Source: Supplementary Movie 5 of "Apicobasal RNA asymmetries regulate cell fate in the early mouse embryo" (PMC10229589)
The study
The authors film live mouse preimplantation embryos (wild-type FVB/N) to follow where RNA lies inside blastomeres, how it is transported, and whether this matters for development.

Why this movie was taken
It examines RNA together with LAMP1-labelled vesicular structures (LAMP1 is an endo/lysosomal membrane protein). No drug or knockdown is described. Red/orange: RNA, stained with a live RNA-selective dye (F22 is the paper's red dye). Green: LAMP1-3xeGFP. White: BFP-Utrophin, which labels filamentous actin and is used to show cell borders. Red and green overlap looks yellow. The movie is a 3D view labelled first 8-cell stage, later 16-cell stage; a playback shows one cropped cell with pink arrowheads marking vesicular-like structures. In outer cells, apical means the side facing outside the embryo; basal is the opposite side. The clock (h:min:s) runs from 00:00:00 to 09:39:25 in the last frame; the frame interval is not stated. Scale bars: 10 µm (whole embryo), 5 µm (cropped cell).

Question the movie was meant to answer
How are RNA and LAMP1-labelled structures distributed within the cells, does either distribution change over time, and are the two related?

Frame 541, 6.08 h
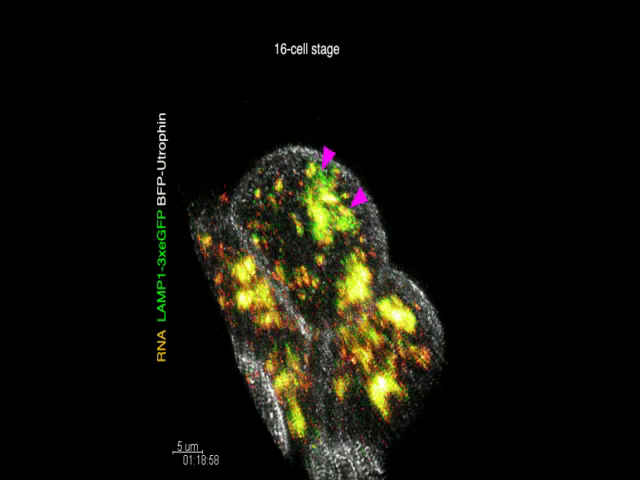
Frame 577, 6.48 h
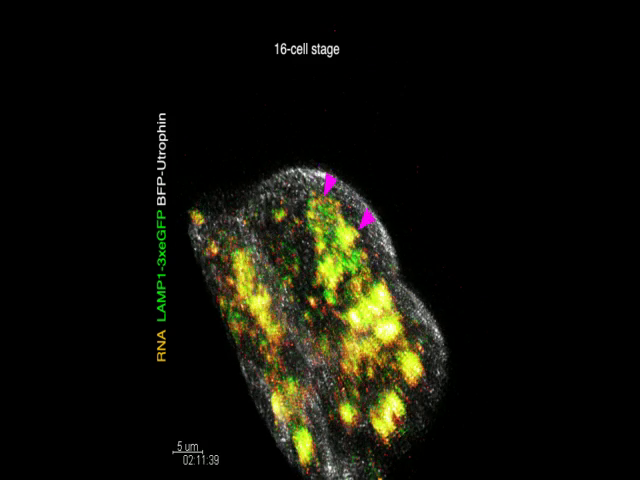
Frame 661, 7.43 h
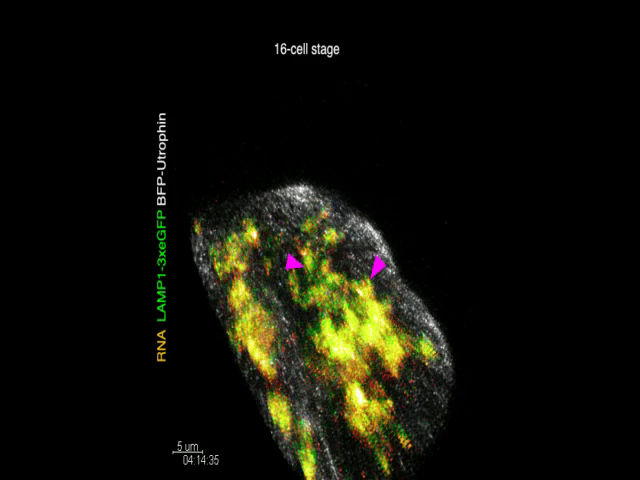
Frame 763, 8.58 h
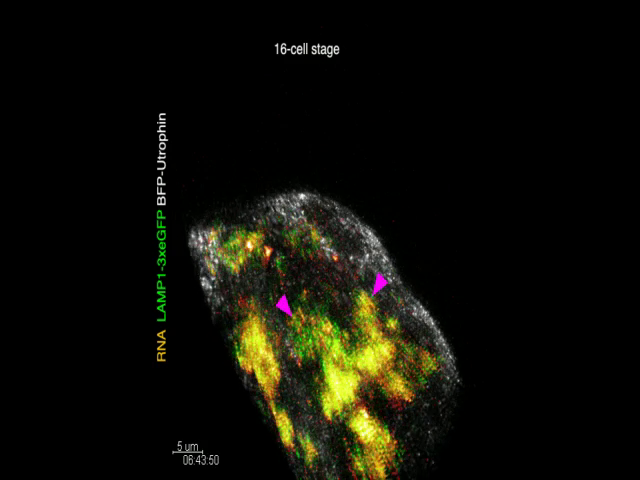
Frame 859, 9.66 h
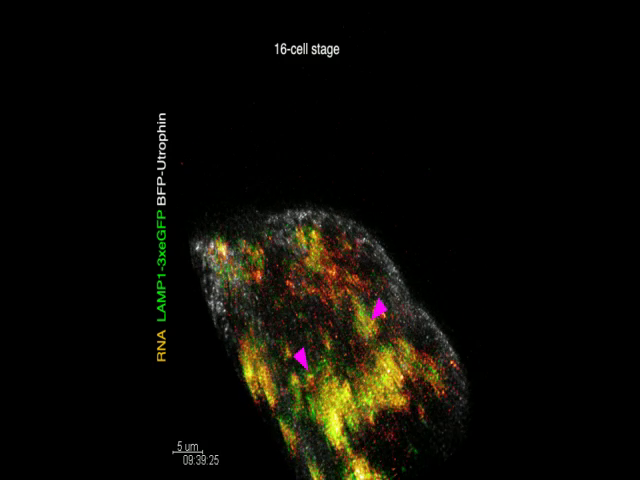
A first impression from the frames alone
An RNA-rich, LAMP1-poor pool appears apically after the LAMP1 clusters have gone. Seen: after about 7 h 10 min, RNA-dominated speckle builds up beneath the apical cortex and is broad by 9 h 39 min, while the main mixed clusters stay deep. It follows the clearance, so it does not look like a simple residue left behind. Inference: it could be RNA unloaded from organelles, newly exported RNA held apically, or RNA with another carrier such as ER, mitochondria or ribosomes. Late dye accumulation remains possible. One cell could thus hold two RNA compartments with different organelle partners.

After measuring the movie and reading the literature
RNA signal returns beneath one outer cell's surface
In one outer cell of one 16-cell mouse embryo, RNA-dye signal leaves the outward-facing side together with lysosome-like vesicles and then, a few hours later, comes back there as fine speckle with little of the vesicle label; the paper already shows the end state, and late dye or display effects could explain the return.

No test of cause could be run on this movie, and the test of repetition went mostly the wrong way: a clear late rise of apical red in 1 of 2 outer cells measured, a weak and mixed return in Movie 2, and none in Movie 1. With that said, the first reader saw something real in the cell described.

Outer cells of the 16-cell mouse embryo send most of their dye-labelled RNA inward, and this movie shows LAMP1 vesicles going with it. Beneath the apical cortex of the cropped cell, red falls from 68 to 14 grey levels by about 6 h and climbs to 48 by the last frame, while LAMP1 green falls from 80 to 14 and recovers only to 26. The red-to-green ratio goes from 0.85 to 1.82; in deep clusters it goes from 0.98 to 1.17 after 6 h. The fading actin label could fake this, but in pixels with little white, red still rises 37 to 64 and green does not. The RNA look-up table seems to turn from red to orange with brightness, so dim RNA always looks LAMP1-free; comparing pixels of equal red, the late apical pool still has less than half the green of early apical clusters. A LAMP1-positive spot lies beside it.

Other measurements are less kind. The right-hand cell also turns redder, but because its green falls; its mean red does not rise. The neighbour's rim gains little. Over all pixels raw apical red rises only 63 to 74, and the largest step is the last. An extra-embryonic blob doubles in red, though it declines while the apical signal still grows. Late dye or a display floor therefore stays a serious rival; a uniform gain change does not, since deep clusters do not brighten.

The paper holds much of the answer. It describes dispersed apical RNA foci with poly(A) RNA, tRNA, ribosomes and ER, against basal rRNA-rich clusters. Fig. 3a is this same embryo, and its masked cell at 9 h 39 min displays the apical speckle, unremarked. Two RNA compartments with different partners is the paper's own model. What I did not find there is the order, emptying then partly refilling; its text says the gradient is maintained and its time plot covers the basal side. Supplementary Fig. 3 was read only as a legend.

I accept the observation for this cell and none of the proposed origins: unloading, new export and organelle staining are untested. The deciding test is raw single-cell apical RNA intensity over 6-12 h in several embryos, with an inert red dye as control and poly(A) FISH at 6 and 10 h.

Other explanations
1. Late dye redistribution/uptake, or a red-channel or display effect lifting dim signal over the floor (about 35%). For: an extra-embryonic blob rises 66 to 135 over frames 147-339; the neighbour's dark-pixel red rises 26 to 34 late; F22 was injected once at the 1-cell stage; Movie 9 looks abruptly brighter between 3:29 and 4:06. Against: deep red falls about 13% while apical red rises 3.4-fold; the blob falls from 135 to about 118 while apical red still climbs; background flat; the right-hand cell's mean red does not rise.
2. Unloading from lysosomes apically (about 5%, untested). Against: clusters left hours earlier; no splitting seen.
3. Newly exported RNA held apically (about 5%, untested).
4. F22 in mitochondria or another organelle (about 4%, untested). A reviewer raised mitochondrial RNA; the paper states RNase sensitivity (panel not viewed).
5. Pure projection or white-fading artefact (about 3%). Against: dark-pixel test and the paper's segmented-cell panel. Dispersal before mitosis is possible; no rounding is seen by the end.

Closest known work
PMC10229589 (opened; the source) is the nearest and the only paper opened. Same: this cell and its endpoint, and two RNA populations with different partners (basal with lysosomes, apical with ribosomes/ER). Left as new: only the order, emptying then partial refilling, in 1 cell. Abstracts only: PMC6890474, RNA granules ride lysosomes via ANXA11 in other cells; PMC11637431, apical-basal mRNA polarisation in human intestine; PMC11913445, endolysosomal assemblies in mouse oocytes and embryos, not RNA. The search aimed at late apical redistribution was refused at the call limit, so absence from print is weakly tested.

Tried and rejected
White fading as the cause of the R-B rise: rejected with dark pixels. Hue as a measure of LAMP1: unsafe because of the orange look-up table; replaced by matched-red comparison. Uniform gain rise: rejected because deep clusters do not brighten; selective uptake or a display-floor effect is not rejected. My first version said several cells gain red together: withdrawn, since one 'other' cell was the same cell and the other lost green without gaining mean red. First colour-label script failed. Movie 2 bands are noisy because other cells enter the zone.

